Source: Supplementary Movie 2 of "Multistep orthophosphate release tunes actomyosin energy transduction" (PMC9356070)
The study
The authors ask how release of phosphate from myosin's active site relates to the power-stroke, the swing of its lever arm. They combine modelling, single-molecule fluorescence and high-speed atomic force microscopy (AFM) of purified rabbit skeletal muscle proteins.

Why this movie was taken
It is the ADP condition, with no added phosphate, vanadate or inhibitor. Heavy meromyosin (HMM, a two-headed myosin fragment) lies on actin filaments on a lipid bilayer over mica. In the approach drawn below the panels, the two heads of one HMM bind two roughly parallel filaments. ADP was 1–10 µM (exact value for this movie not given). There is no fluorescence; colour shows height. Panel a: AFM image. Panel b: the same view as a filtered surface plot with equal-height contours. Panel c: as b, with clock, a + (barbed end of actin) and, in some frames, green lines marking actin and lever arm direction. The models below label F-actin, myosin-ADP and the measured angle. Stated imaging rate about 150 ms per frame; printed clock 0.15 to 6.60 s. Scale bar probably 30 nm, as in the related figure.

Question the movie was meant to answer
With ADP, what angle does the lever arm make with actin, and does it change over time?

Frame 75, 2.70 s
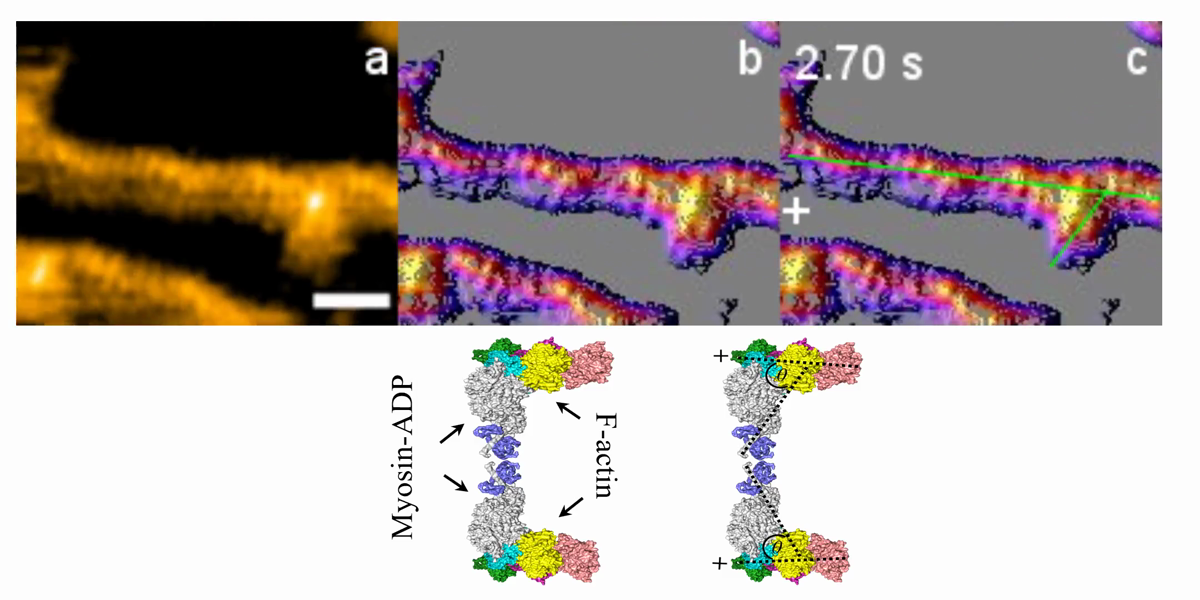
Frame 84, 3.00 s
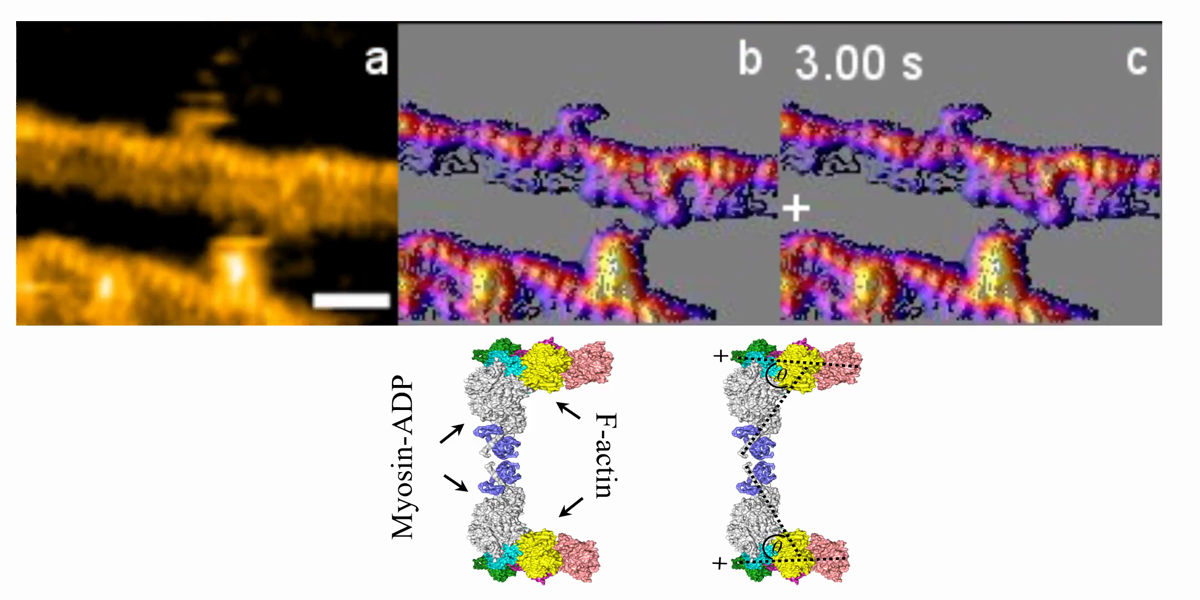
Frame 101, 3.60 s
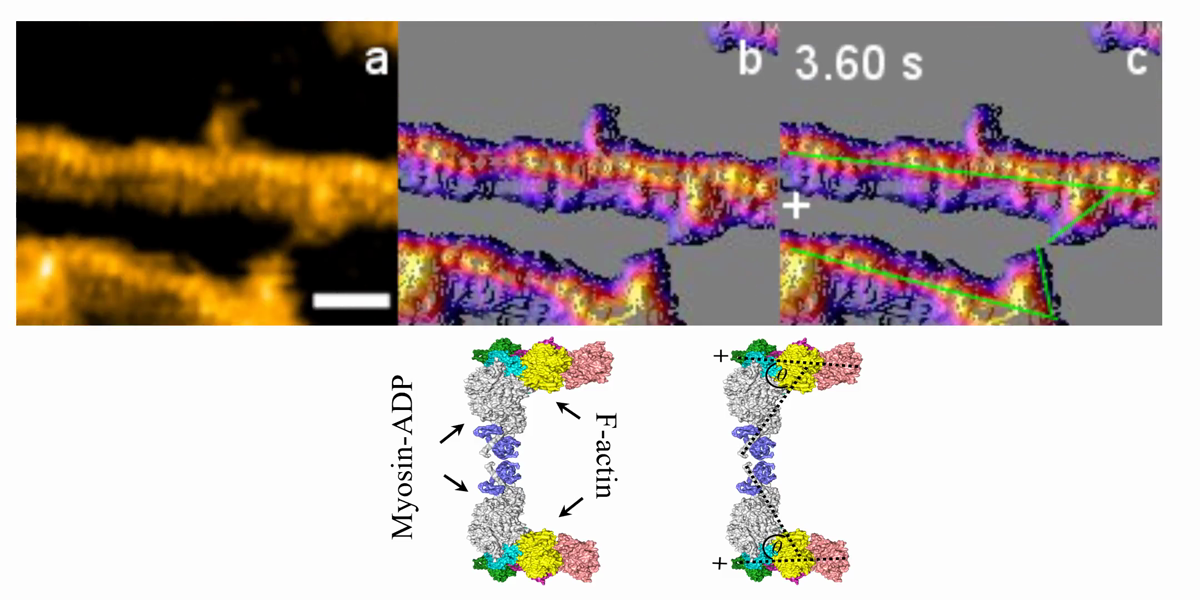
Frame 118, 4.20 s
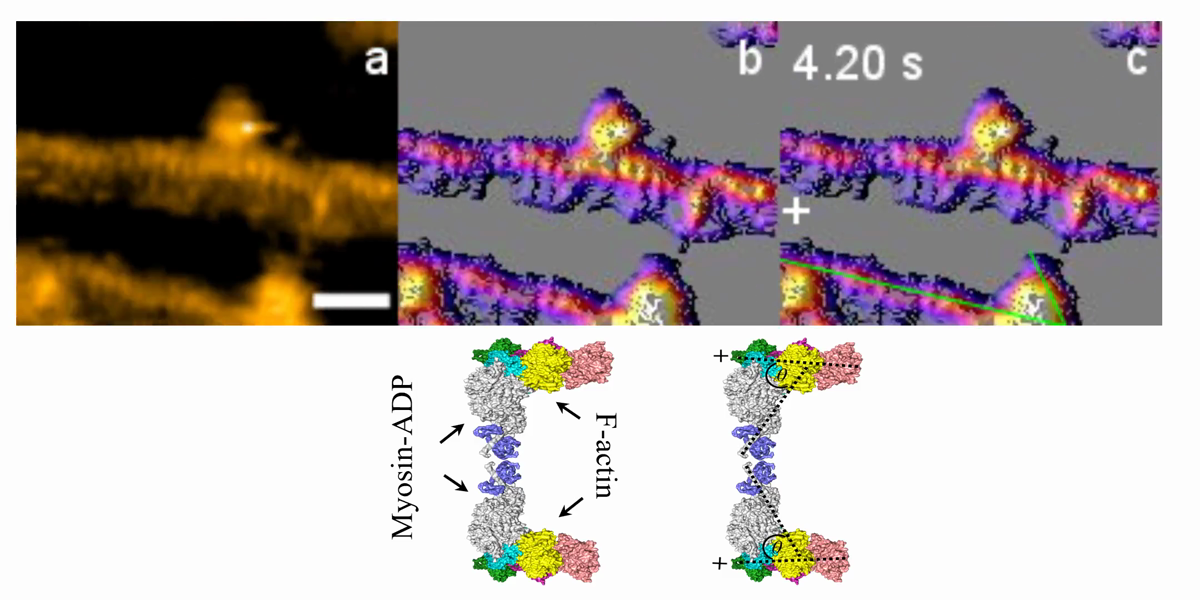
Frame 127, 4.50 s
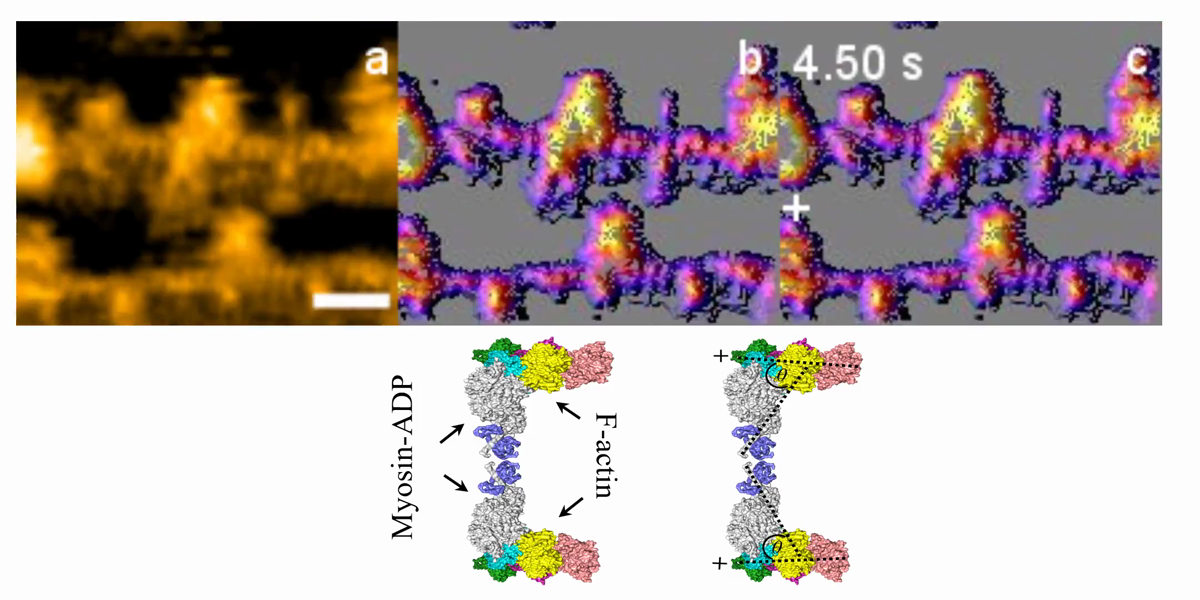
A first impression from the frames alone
Protein on the far side of actin occupies places about three, two, then one half-repeat from the bound head. Seen: outer-side protein lies roughly 105 nm from the head site at 2.40 to 2.85 s, about 70 nm at 3.00 and 3.45 s, and about 35 to 40 nm at 3.60 to 4.35 s (my estimates). It is absent at 3.30 s. The bump at 1.80 s also lay about 36 nm from the head, so the last site may have been visited earlier. Known: the two actin strands present sites on opposite sides at related axial positions every half-repeat. Inference: the bound head and its visitors appear to share one helical register. The sequence could be one HMM hopping toward the head, or binding favoured near an occupied site. Unrelated molecules using the only sites visible to the tip, or a crossing filament at the edge at 2.40 s, are also possible.

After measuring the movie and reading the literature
Visiting protein keeps to actin's helical spacing
In one recording, protein that comes and goes on the far side of an actin filament tends to sit near whole numbers of helical half-turns from a bound myosin head, as actin's twist predicts, but its apparent march toward the head is a selected stretch in which both moves coincide with sudden shifts of the view.

What cannot be tested comes first. Nothing labels the visiting protein, no continuous raw recording of this clip was found, and there are too few events to ask whether a bound head attracts others. A search of raw movies S10-S12 found no match, though the method recovers a known duplicate perfectly.

Actin is a two-stranded helix, so a myosin projecting sideways should attach well only about once per half-turn. The first reader saw protein on the far side of a filament at roughly three, two and then one half-repeat from a bound head, and wondered whether a molecule was hopping toward it.

The positions are real on this one filament. The outer mass lies about 111 nm from the head at 2.40-2.85 s (a lower limit, cut by the view), 73 nm at 3.15 and 3.45 s, and 32-42 nm at 3.60-4.35 s except at 4.05 s, when it peaks opposite the head. A bright spot on the lower filament shows that the head stayed put while the outer mass changed site.

The spacing roughly follows actin. The filament's own crossovers repeat at about 40 nm. Nine of ten outer episodes lie within 10 nm of that ruler measured from the head, where chance gives five, but only five of ten lie within 5 nm. After allowing for the choice of ruler, p is 0.0015-0.03 depending on which episodes count. A 36 nm ruler fits the three claimed sites but not the full record. Head spacing in other movies was clear in only one (S8, 33 nm) and weak in another (S12, about 41-45 nm). This is moderate support for known helical site selection, as in muscle target zones (PMC2936580).

The march toward the head is not supported. A visitor was already at one half-repeat at 1.80 s and opposite the head at 1.95-2.10 s. Both advances (2 of 2) occur exactly when the whole view jumps by about 25 nm, through stage moves like one the authors admit elsewhere or through cuts. The direction is also opposite to myosin II stepping.

The far mass could be an edge object, though the stretch was empty when the view shifted to expose it. That the visitors are HMM from nearby filaments is inferred from the rinse before imaging.

The paper's ADP figures measure lever arm angles. It warns that heads may change position and sites change occupants, but I found no report of the register. What remains is a small, ordinary example of a known rule.

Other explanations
Rivals 1, 2 and 5 can act together with register, so the likelihoods do not sum to 100.

1. One HMM hopping toward the bound head (about 15%). For: usually one outer site is filled at a time; -73 is refilled after an empty frame; HMM was rinsed out before imaging, so visitors must come from nearby filaments. Against: a visitor was at -36 and at the head site before the far mass appeared; both of 2 advances fall on view shifts; no intermediate positions; net movement is away from the barbed end, opposite to myosin II stepping. Identity untested.

2. Binding favoured near an occupied head (about 5%). For: HMM can bind cooperatively. Against: the farthest site was held four frames, as long as most nearer episodes. Not testable against random filling.

3. Crossing filament or edge object at 2.40-2.85 s (about 20% for that episode). For: tall, broad, cut by the edge. Against: at 3.00 s the shifted view exposes that stretch and it is empty. If true, only two of three claimed sites remain.

4. Chance agreement with the ruler (about 15%). For: few, dependent episodes, a strip and episodes chosen after looking, scan-corrected p as high as 0.03. Against: the ruler matches the filament's own crossovers.

5. Tip sweeping or dislodging loose protein. For: streaks at 3.00 and 3.90-4.05 s. It can explain appearance and loss, not spacing.

6. Drift of one fixed bump (under 5%). Against: fiducial and head agree within about 8 nm.

7. Cut or non-consecutive frames at the view shifts. For: the scene changes completely at 4.50 s. Manual stage moves are admitted in another recording, an alternative cause. Unresolved: the clip was not found in S10, S11 or S12 or, with vertical scale varied, in S11 panel 3 (best 0.93, scattered frames). A known duplicate (S9b in S11) scored 1.00 with the same method, a check.

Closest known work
Nearest: PMC2936580 (opened by keyword): insect flight muscle tomography; strong-binding heads confined to target zones every 38.7 nm. Same: a preferred axial zone per half-repeat. Different: regulated filaments, troponin marks the repeat, no dynamics. What is left as new: only an example on bare actin, in ADP, watched live, on one filament.

PMC5071871 (opened by keyword): HMM binds actin cooperatively and sparsely at low ATP; transient S1 seen by high-speed AFM. No distances from a bound head in the passages read.

PMC9610768 (opened by keyword): high-speed AFM of actin half-helical pitch, with bound Rng2 clusters near crossovers. Different protein.

PMC10370000 (abstract only): myosin-5 strides of 22-34 subunits against the classical 36 nm. Processive motor.

From memory, untested: optical-trap mapping of myosin target zones (search in a check did not find it).

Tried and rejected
First edge fit locked onto the lower filament; replaced by a slope-limited fit. First crossover autocorrelation returned missing values; redone. Drift as the cause of the positions rejected. My earlier p values (0.002, 0.0003) picked the ruler after the fact; replaced by scan-corrected values. My earlier claim that S9 supports regular spacing was by eye and is withdrawn. Matching the clip to raw movies failed, now with a positive control, so continuity across the view shifts could not be checked. Occupancy near versus far from a head: too few events. S12 panel b and S8 panel 3 gave no usable period.

